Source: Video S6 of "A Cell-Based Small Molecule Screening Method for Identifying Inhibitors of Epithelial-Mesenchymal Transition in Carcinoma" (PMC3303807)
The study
The authors develop an imaging screen in NBT-II bladder carcinoma cells, in which a growth factor (EGF, HGF or IGF-1) is used to induce epithelial-mesenchymal transition (EMT), and test targeted small molecules in it.

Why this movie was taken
It is a secondary test of one compound per target group, here GDC-0941, a PI3K inhibitor. Cells were plated sparsely, grown for 72 h into epithelial colonies, kept overnight in medium with or without compound, then given growth factor just before filming. Six panels, one colony each. Top row (Control), growth factor only: A EGF, B HGF, C IGF-1. Bottom row, GDC-0941 plus: D EGF, E HGF, F IGF-1. Greyscale transmitted-light images (they look like phase contrast; the mode is not stated); no fluorescent marker is shown. One image every 5 min for about 19 h; clock printed in each panel. No scale bar; compound dose for the movie not stated.

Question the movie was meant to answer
How do the colonies and their cells behave over time under each growth factor, with and without GDC-0941?

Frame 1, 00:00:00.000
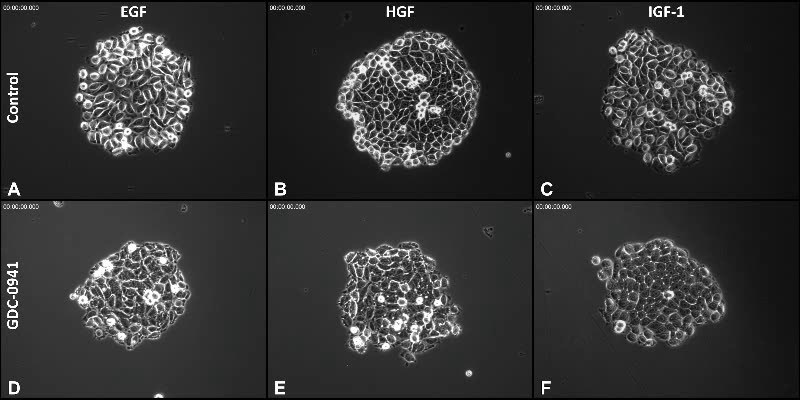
NBT-II carcinoma cells keep enough epithelial character to grow as cohesive islands, in which E-cadherin junctions tied to cortical actin normally hold neighbours together. EGF, HGF and IGF-1 each activate their own receptor tyrosine kinase (EGFR, MET, IGF-1R), and all three feed the Ras–ERK and PI3K–Akt pathways. In other work, this signalling loosens junctions, drives Rac-dependent lamellipodia and turns colonies into scattered, migratory cells. GDC-0941 blocks class I PI3K, so the movie asks which parts of that response need PI3K under each ligand.

Growth factor has only just been added, and all six colonies are still compact islands with no cells migrating away. The HGF control is the clearest epithelium: flat polygonal cells share continuous borders, and the rim is nearly smooth. The IGF-1 colony with inhibitor is similarly tightly packed, so overnight PI3K inhibition has not dissolved cohesion. Cells in the EGF control are already more ovoid and separately outlined, which could be a very early response or simply colony variation. The bright round cells, conspicuous in the inhibitor-treated EGF and HGF colonies, are thick or weakly attached; they may be mitotic, dying or sitting on top, and one frame cannot tell which.

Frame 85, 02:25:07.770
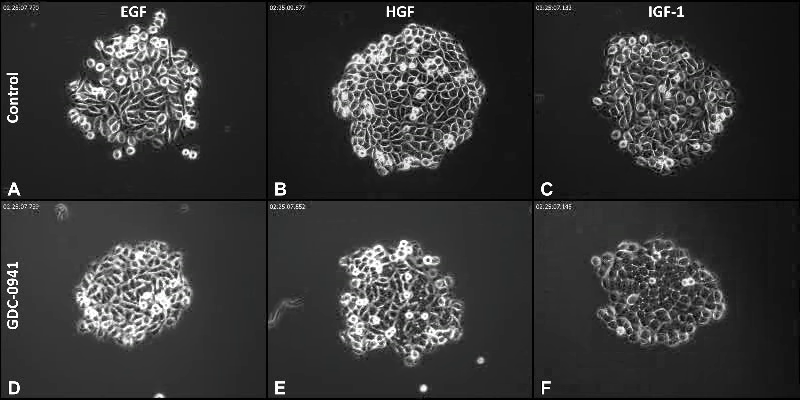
EGF is dispersing its control colony first. The cells lengthen into spindles by about 1:10, dark gaps open between them, and by 2:25 the rim is ragged, with a file of cells reaching outward and a few rounded cells and pairs lying just off the edge. Change this fast probably begins with actin remodelling and junction disassembly, ahead of the slower loss of epithelial gene expression. The IGF-1 control is following more mildly, its inner cells narrowing while the colony holds together. The HGF control remains a polygonal sheet that has spread only slightly, so MET signalling either acts more slowly here or is weaker at this dose.

With GDC-0941, the EGF colony stays compact and its outline becomes rounder, so outward movement probably needs PI3K. Whether its cells also change shape is unclear, because this colony drifts steadily out of focus. In the inhibited HGF colony, more rim cells round up and the edge becomes notched while the colony barely spreads, which could be loosened adhesion or stress. The inhibited IGF-1 colony barely changes.

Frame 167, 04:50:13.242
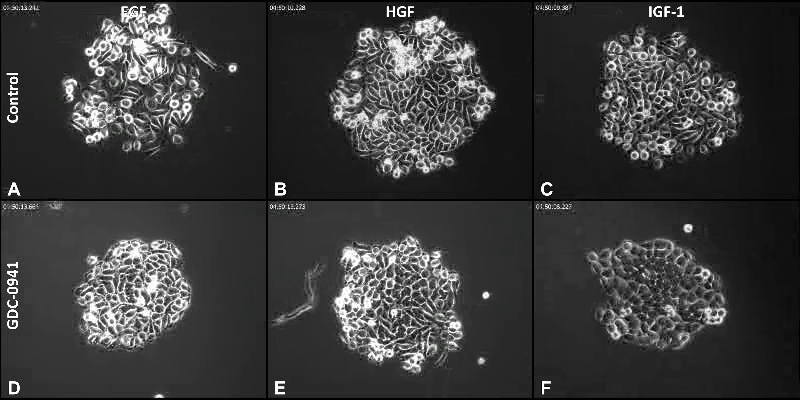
EGF continues to loosen its control colony, but unevenly. The cells draw back together between about 2:50 and 3:35, and strays near the edge become hard to separate from the rim. By 4:50 gaps reopen between clumps, and thin spindle cells trail toward a rounded cell outside. Junctions are probably breaking and re-forming while the cells pull on one another. HGF now acts too: from about 3:15 its smooth rim becomes lobed, rounded cells pile up and inner cells narrow, so its earlier quiet was at least partly delay. The IGF-1 control still reshapes without dispersing.

With GDC-0941, the EGF colony stays compact. Its shared borders look clear again from about 4:15, but they do so abruptly as focus returns, so the cells may have kept them throughout. In the inhibited HGF colony, many rounded cells flatten back and the notches fill, arguing against widespread death. It now covers about 1.25 times its starting area, as the HGF control does, so PI3K inhibition is not slowing this early enlargement. Long kinked strands lie beside it and keep their bends as they shift and turn; they are probably debris rather than cells, and say nothing about motility. The inhibited IGF-1 colony hardly changes.

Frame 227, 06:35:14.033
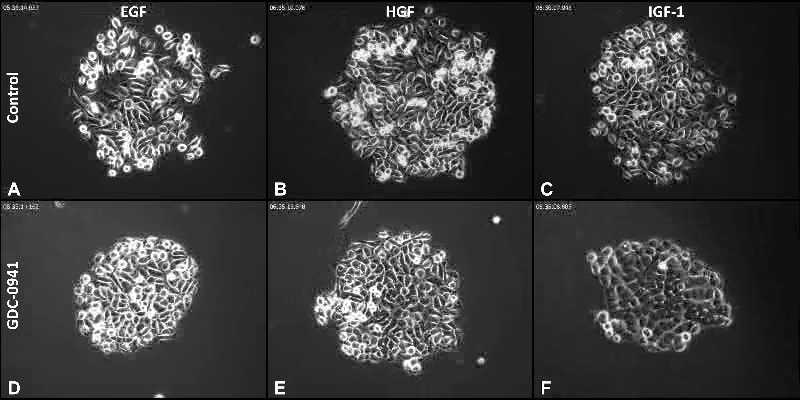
HGF has now broken up its control epithelium: the central mosaic that persisted at 4:50 gives way, mostly after 5:40, to narrow cells with gaps between them. IGF-1 also moves beyond internal reshaping. Its colony pushes out a lobe from about 5:40, and cells along one flank then separate, so adhesion is loosening later than under EGF. Under EGF, spindle cells keep changing neighbours. The file reaching outward is drawn back by about 5:40, while another small group protrudes at 6:35. Some cell-cell attachments probably still hold, making dispersal a tug-of-war rather than a clean release.

With GDC-0941, the EGF colony enlarges by about a tenth. A round cell standing in a notch of its rim until about 6:00 is then taken back in and none escapes, again pointing to PI3K in outward escape. In the inhibited HGF colony, rounded cells bulge from one side without scattering, while the sheet keeps pace with its control in area. The kinked strand touches its edge and moves off with its shape unchanged, as debris would. The inhibited IGF-1 colony stays cohesive; the nearby round cell leaves view, perhaps only drifting.

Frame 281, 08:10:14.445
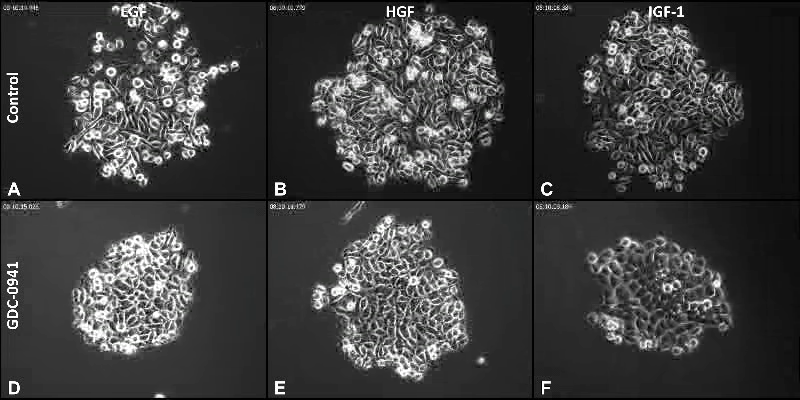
EGF-treated cells are now spreading apart across much of their control colony, most clearly on the side where rounded and spindle cells stand separated by open gaps. Escape is still reversible. A file of cells stretches out toward the lone outer cell by about 7:35, rounds up near 7:50, and by 8:10 lies as a shorter chain against the rim. The cells probably keep adhesive contacts or tethers and contract along them. HGF and IGF-1 drive more collective spreading: the HGF colony pushes out a broad lobe, and the IGF-1 lobe fills with narrow cells while the nearby rim loosens.

With GDC-0941, the EGF colony begins to lose its smooth rim at one corner, but no cell leaves. The inhibited HGF colony expands and becomes lobed, with its rounded bulge partly flattening. At about 1.6 times its starting area it has almost kept up with the HGF control, so PI3K inhibition has had little effect on HGF-driven enlargement, part of which could be growth. The inhibited IGF-1 colony enlarges more slowly, to about 1.2 times its start. Between about 7:00 and 7:20 two of its central round cells each give way to a pair, possibly by dividing.

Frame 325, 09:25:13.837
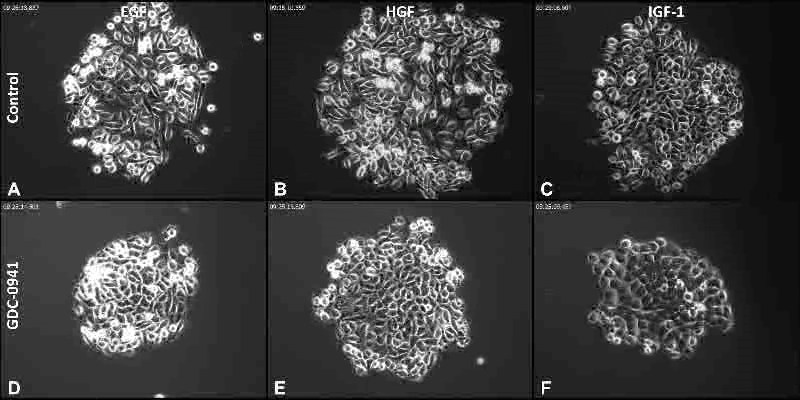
EGF-driven dispersal reaches the colony interior. From about 8:35 the central cells pull apart, and by 8:55 a gap lies inside a rim of spindle cells lined up end to end along one flank. By 9:25 elongated cells largely refill it, so the mass is rearranging rather than steadily emptying. Cells are also escaping: the short chain gives up rounded cells, and several now lie clear of the rim. Contraction probably breaks some contacts while others hold the files together. The HGF colony absorbs its lobe into a broader front, while gaps open among spread cells on the opposite side. IGF-1 reverses part of its loosening: the lobe merges and many cells become polygonal again, suggesting its junctions remain able to re-form.

With GDC-0941, the EGF colony stays compact, but a few rounded cells now project from one corner, barely attached. The inhibited HGF colony's flank cells round up, separate and regroup without travelling far, around a cohesive interior. The inhibited IGF-1 colony holds its footprint.

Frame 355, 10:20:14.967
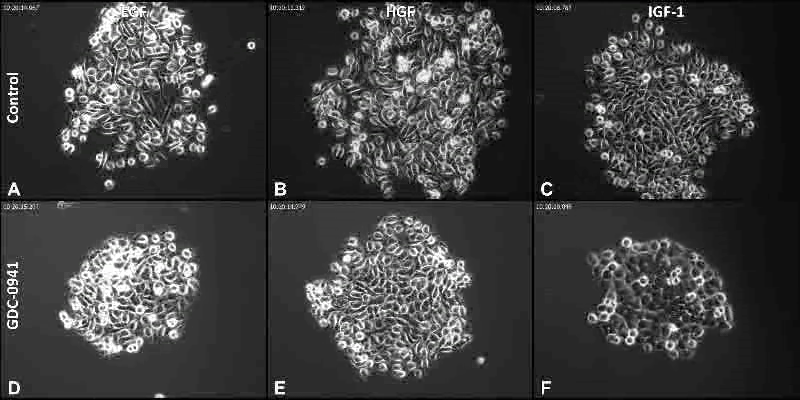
EGF is now freeing cells in small groups, although contact still shapes their movement. By about 9:50 several rounded cells have pulled off one flank, and by 10:20 some lie in a loose row with one cell farther out. The lone outer cell shifts inward, pairs with another cell near 9:50, then separates again, so contacts outside the colony are also brief. HGF-treated cells partly refill their earlier gap, but the rim frays and one rounded cell stands clear from about 10:05, adding individual escape to collective spreading. The IGF-1 cells narrow again and push out renewed lobes, so their return to a polygonal mosaic was temporary. The lower lobe advances as a continuous sheet and by about 9:45 reaches the edge of the field, beyond which its fate is hidden.

With GDC-0941, the EGF colony reabsorbs its projecting cells, then roughens with new rounded rim cells. The inhibited HGF colony spreads and its inner cells lengthen, probably through PI3K-independent signalling such as ERK, without dispersing. The inhibited IGF-1 colony keeps its footprint while more rim cells round up.

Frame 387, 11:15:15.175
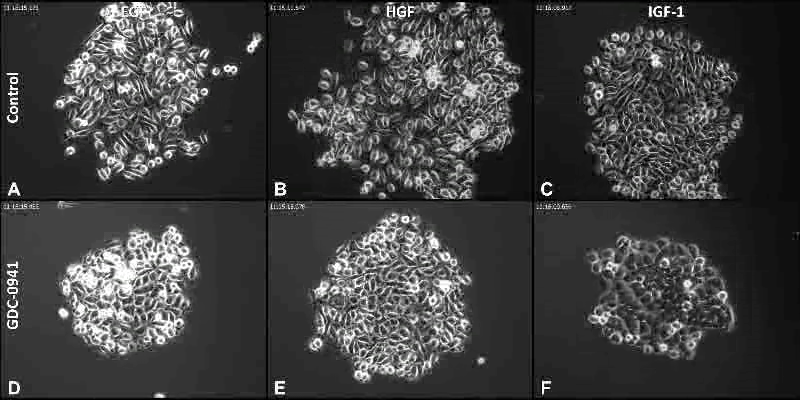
HGF is now dispersing one whole flank of its control colony rather than only fraying the rim. Gaps open there from about 10:45 and persist to 11:15, leaving ovoid cells spaced apart, while the opposite front advances as a denser mass. The flank is blurred, but its lasting gaps support real loss of contact. Cells under MET signalling therefore scatter and spread collectively within one colony, perhaps because junction strength varies locally. EGF's outer cell and another escapee meet around 10:45 and stay close as they move outward; a short row follows from the rim. The trailing cells on another flank rejoin as spindles. IGF-1's lobe is drawn back by about 10:45, so its cells still pull together as a sheet.

With GDC-0941, the EGF colony stays compact, though one rounded cell stands just clear from about 10:55. The inhibited HGF colony reabsorbs most of its bulge and becomes rounder, its spreading still cohesive. The inhibited IGF-1 colony keeps its footprint as some rim cells flatten.

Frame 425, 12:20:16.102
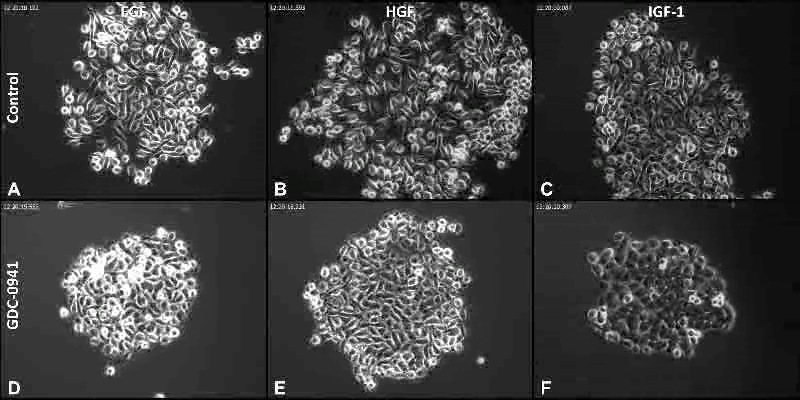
HGF is now pulling its control colony apart from within. From about 11:25 the central cells stretch across widening gaps, and by 12:20 a large space separates the loosened interior from a crescent of cells still packed along the advancing front. Front cells probably keep stronger mutual contacts while traction outward breaks weaker ones behind them. EGF's escapees gain followers: spindle cells bridge from the rim around 11:40, and by 12:20 the outer cells form two short groups, so contact still guides escape. IGF-1 loosens again, more than before. A notch opens between two lobes from about 11:55, and many inner cells become separate ovals.

With GDC-0941, the EGF colony draws in its corner lobe and rounds up, now about 1.5 times its starting area. Its earlier stray stays close to one side, and from about 11:55 a second cell sits just off the rim elsewhere, so rare detachment without dispersal is possible under PI3K inhibition. The inhibited HGF colony extends a short row of rounded cells by 12:20 from an otherwise cohesive sheet, so limited PI3K-independent protrusion persists. The inhibited IGF-1 colony barely changes.

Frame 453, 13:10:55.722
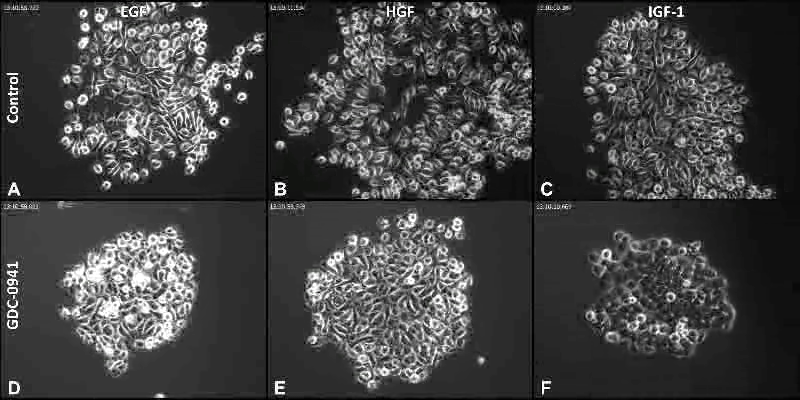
HGF's central loosening has become a true opening in its control colony. Scattered gaps merge near the centre from about 12:45, and by 13:10 narrow cells stretch across the hole, while the earlier space behind the packed crescent largely fills. Cells probably pull away from weak contacts while stronger ones hold the surrounding mass together. EGF's separate outer groups become linked to the rim by a loose stream by 13:10, with more cells following. Its inner spindles line up in bundles, so cells keep coordinating as they leave. IGF-1 closes the notch between its lobes, yet narrow cells persist. A row of cells that appeared at the field edge now meets the base of one flank; it could be the margin of the sheet already out of view, or a neighbouring colony, so it is not evidence of escape.

With GDC-0941, the EGF colony gathers the cell off its lower rim into a small lobe by about 12:55, so contact persists or re-forms, while its side stray comes to lie at the rim. The inhibited HGF colony pulls in its rounded row, then frays there again by 13:10. The inhibited IGF-1 colony keeps its footprint, with more round cells on or within it.

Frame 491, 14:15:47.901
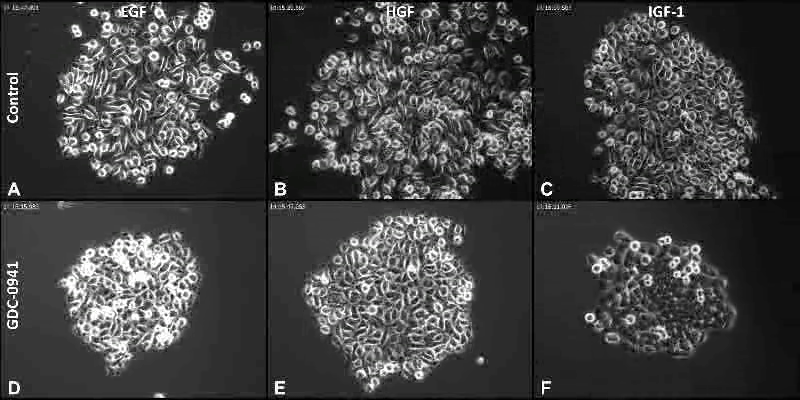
HGF-treated cells close the hole that opened in their control colony. It narrows from about 13:30, and by 14:15 a dense mix of oval and narrow cells fills the centre, so that opening was a passing rearrangement, not the start of steady emptying. Cells probably move in from its edges and renew contacts. Dispersal continues at the flank, where several cells now stand clear. EGF's outward stream breaks by about 13:30, leaving singles and small groups outside a colony of loosely spaced spindles, so links between escapees remain short-lived. On the opposite flank a rounded pair also pulls off the upper rim by about 14:00, so escape is no longer confined to one side. IGF-1-treated cells narrow, then regain rounder outlines by 14:15, while the row at the field edge stays beside the flank and shows no escape.

With GDC-0941, the EGF colony stays cohesive and keeps an attached lobe at its lower rim. A rounded clump stands off the inhibited HGF colony near 13:30, relinks through a row by about 13:45 and is absorbed by 14:15, so re-adhesion still overcomes brief detachment. The inhibited IGF-1 colony keeps its footprint but gains bright round cells, some paired; division is possible, though rounding or weak attachment would look similar.

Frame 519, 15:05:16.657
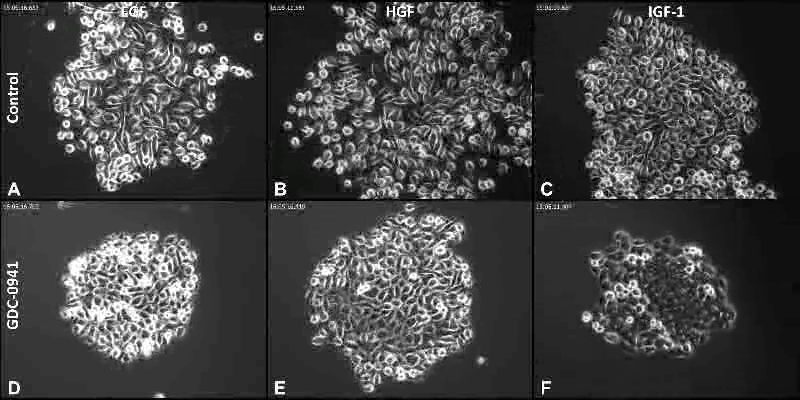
EGF-treated escapees reconnect with their control colony again. Cells outside one flank gather into a small cluster by about 14:35, and by 15:05 a chain of rounded cells links that group to the rim. On the opposite flank, by contrast, one rounded cell stands clear from about 14:30 and moves farther off, so regrouping is common but not universal. Escaping cells probably move along or pull on brief contacts while the interior stays a loose mesh of spindles. HGF-treated strays are likewise overtaken by, or drawn into, a flank that then fans out as spaced ovals, so dispersal and collective advance still alternate. IGF-1-treated inner cells narrow again as rounded cells crowd the lower rim, but the sheet remains continuous.

With GDC-0941, the EGF colony pulls in its small projection by about 14:55, and many piled, rounded cells give way to flatter outlines, arguing against widespread detachment. The inhibited HGF colony loses its pointed corner and becomes rounder; a cell stands just off its flank from about 14:35 to 14:55, without wider scattering. The inhibited IGF-1 colony keeps its footprint and tightly packed core.

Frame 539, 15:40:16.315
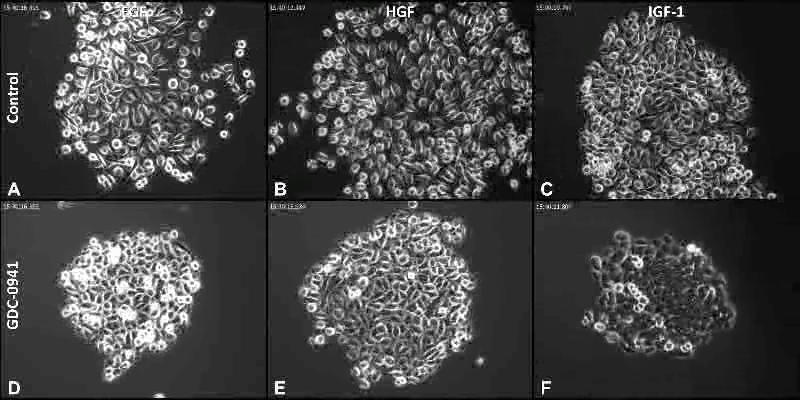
EGF breaks its escapees' link to the control colony again, this time releasing more cells. The chain of rounded cells thins by about 15:20, and from 15:30 single cells and pairs fan out in a loose arc beyond the flank. The spindle bundles at the lower rim also split into separate, often rounder cells, so alignment is as temporary as the links between escapees. HGF sheds a group as well: the fanned-out flank parts by about 15:30, leaving several cells beyond a clear gap while the main mass rounds up behind them. Traction by the leading cells probably exceeded the strength of their rear contacts. The IGF-1 sheet stays continuous, with many inner cells rounder again.

With GDC-0941, the EGF colony extends a short tail of cells from about 15:15; it persists to 15:40 but stays attached, so protrusion is possible without release. The inhibited HGF colony spreads slightly along one flank, where a few rounded cells hang loosely, and one cell stands off its upper rim at 15:40, at most a solitary release. The inhibited IGF-1 colony keeps its footprint and shows fewer bright round cells, suggesting that some flattened.

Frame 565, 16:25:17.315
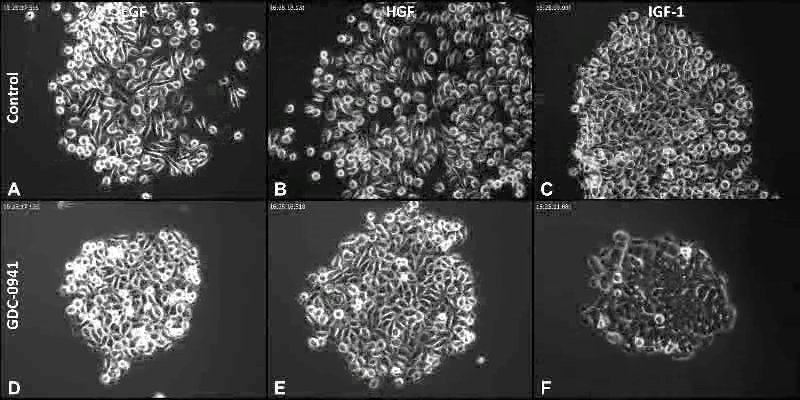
HGF reopens the interior of its control colony, this time mostly by spacing cells out rather than tearing one hole. Gaps widen in the upper centre from about 16:05, and by 16:25 oval and rounded cells there stand apart while a denser mass persists below. Contacts are probably giving way again where traction outpaces junction re-formation. The group shed at the flank stays outside. EGF's escapees also remain free: the arc gathers into pairs and small clusters while the gap to the flank stays open. Spindles realign at the lower rim from about 16:10, so coordinated movement survives loss of cohesion. IGF-1 cells again share polygonal borders, and many piled cells near one flank flatten, although rounded cells loosen along the opposite rim.

With GDC-0941, the EGF colony's tail becomes a blunt knot of rounded cells, still attached. The inhibited HGF colony's inner cells lengthen and its rim roughens, without scattering. The inhibited IGF-1 colony keeps its footprint; its central row of bright round cells fades by about 16:10, supporting flattening, though some loss cannot be excluded.

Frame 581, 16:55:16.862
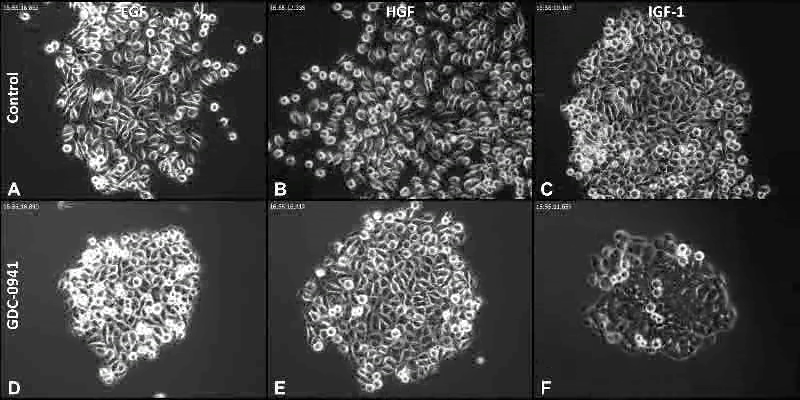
EGF relinks part of its escaping population to the control colony. The open gap at the flank narrows from about 16:40, as the upper escapees and rim cells approach each other, and by 16:55 a chain of mostly rounded cells bridges it. Three cells lower down stay free. At the lower rim a notch opens between spindle groups by 16:40, then largely refills, while a file of spindles reaches a cell below. Escapees probably retain enough adhesion to re-form contacts when they meet. HGF-treated cells largely refill their upper-centre gaps, and the flank fans out as spaced cells toward the shed group, closing much of the gap. IGF-1-treated cells pile up and bulge again along one flank, so the flattening was temporary.

With GDC-0941, the EGF colony's knot shortens into a blunt taper. The inhibited HGF colony absorbs a corner clump and stays cohesive. The inhibited IGF-1 colony regains bright central round cells, several as pairs by 16:40–16:55; this fits division, so cycling may continue, but neighbours rounding together would look similar.

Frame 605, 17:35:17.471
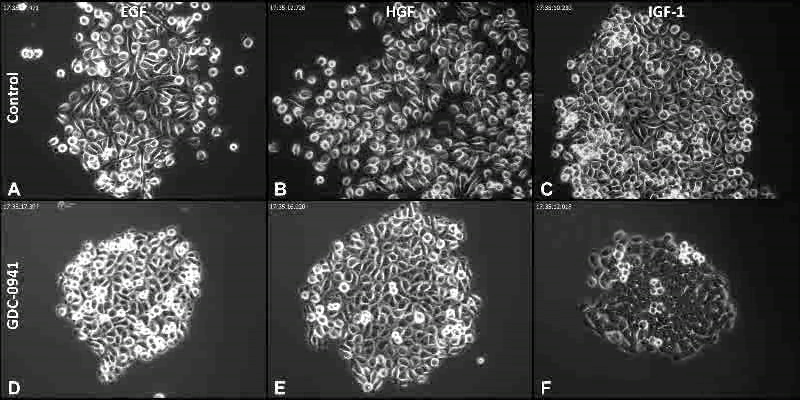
EGF now releases cells as a small group on the flank opposite the main stream of escapees, where only single cells and a pair had left before. Rounded cells leave the upper rim in a short row by about 17:05, and from about 17:20 a cluster of three stands clear, so these cells detach from the colony while keeping contact with one another. On the first flank the bridging chain breaks into singles, while the advancing rim overtakes some of the lower strays. Inside, spindles fan around a gap by 17:30, probably pulling outward against weakened contacts. HGF reopens its centre in much the same way by 17:30, while its flank gathers in most of the shed group. The IGF-1 sheet spreads slightly and stays continuous.

With GDC-0941, the EGF colony keeps its attached taper. The inhibited HGF colony loosens along one flank near 17:05–17:15, then closes ranks into a broader, rounder sheet. The inhibited IGF-1 colony keeps its footprint; its central round pairs persist, leaving division possible but unproven.

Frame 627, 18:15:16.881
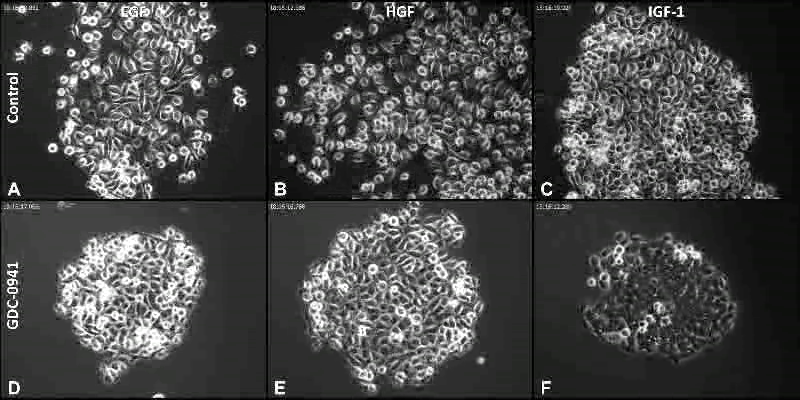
HGF shifts the weak point of its control colony from the interior to the lower rim. Cells fill the central gap by about 18:05, while a notch opens below from about 17:55 and by 18:15 partly separates the spaced flank from a denser mass. Local contacts probably fail where pulling is strongest, then re-form elsewhere.

EGF's escapees show the same short-lived adhesion. The three-cell cluster tightens near 17:50, then separates into more widely spaced cells by 18:15, while on the opposite flank rounded cells gather into a new small group by 18:05. More rounded cells loosen along the rim. The IGF-1 sheet stays continuous, its narrow central cells becoming rounder.

With GDC-0941, the EGF colony's taper rounds into a knob, still attached. The inhibited HGF colony roughens at its rim without scattering. The inhibited IGF-1 colony keeps its footprint. Its upper central pair fades in place by about 17:55, as daughter cells flattening back into the sheet would, although loosely attached cells could do the same. Other round cells gather lower down, so division remains possible but unproven.

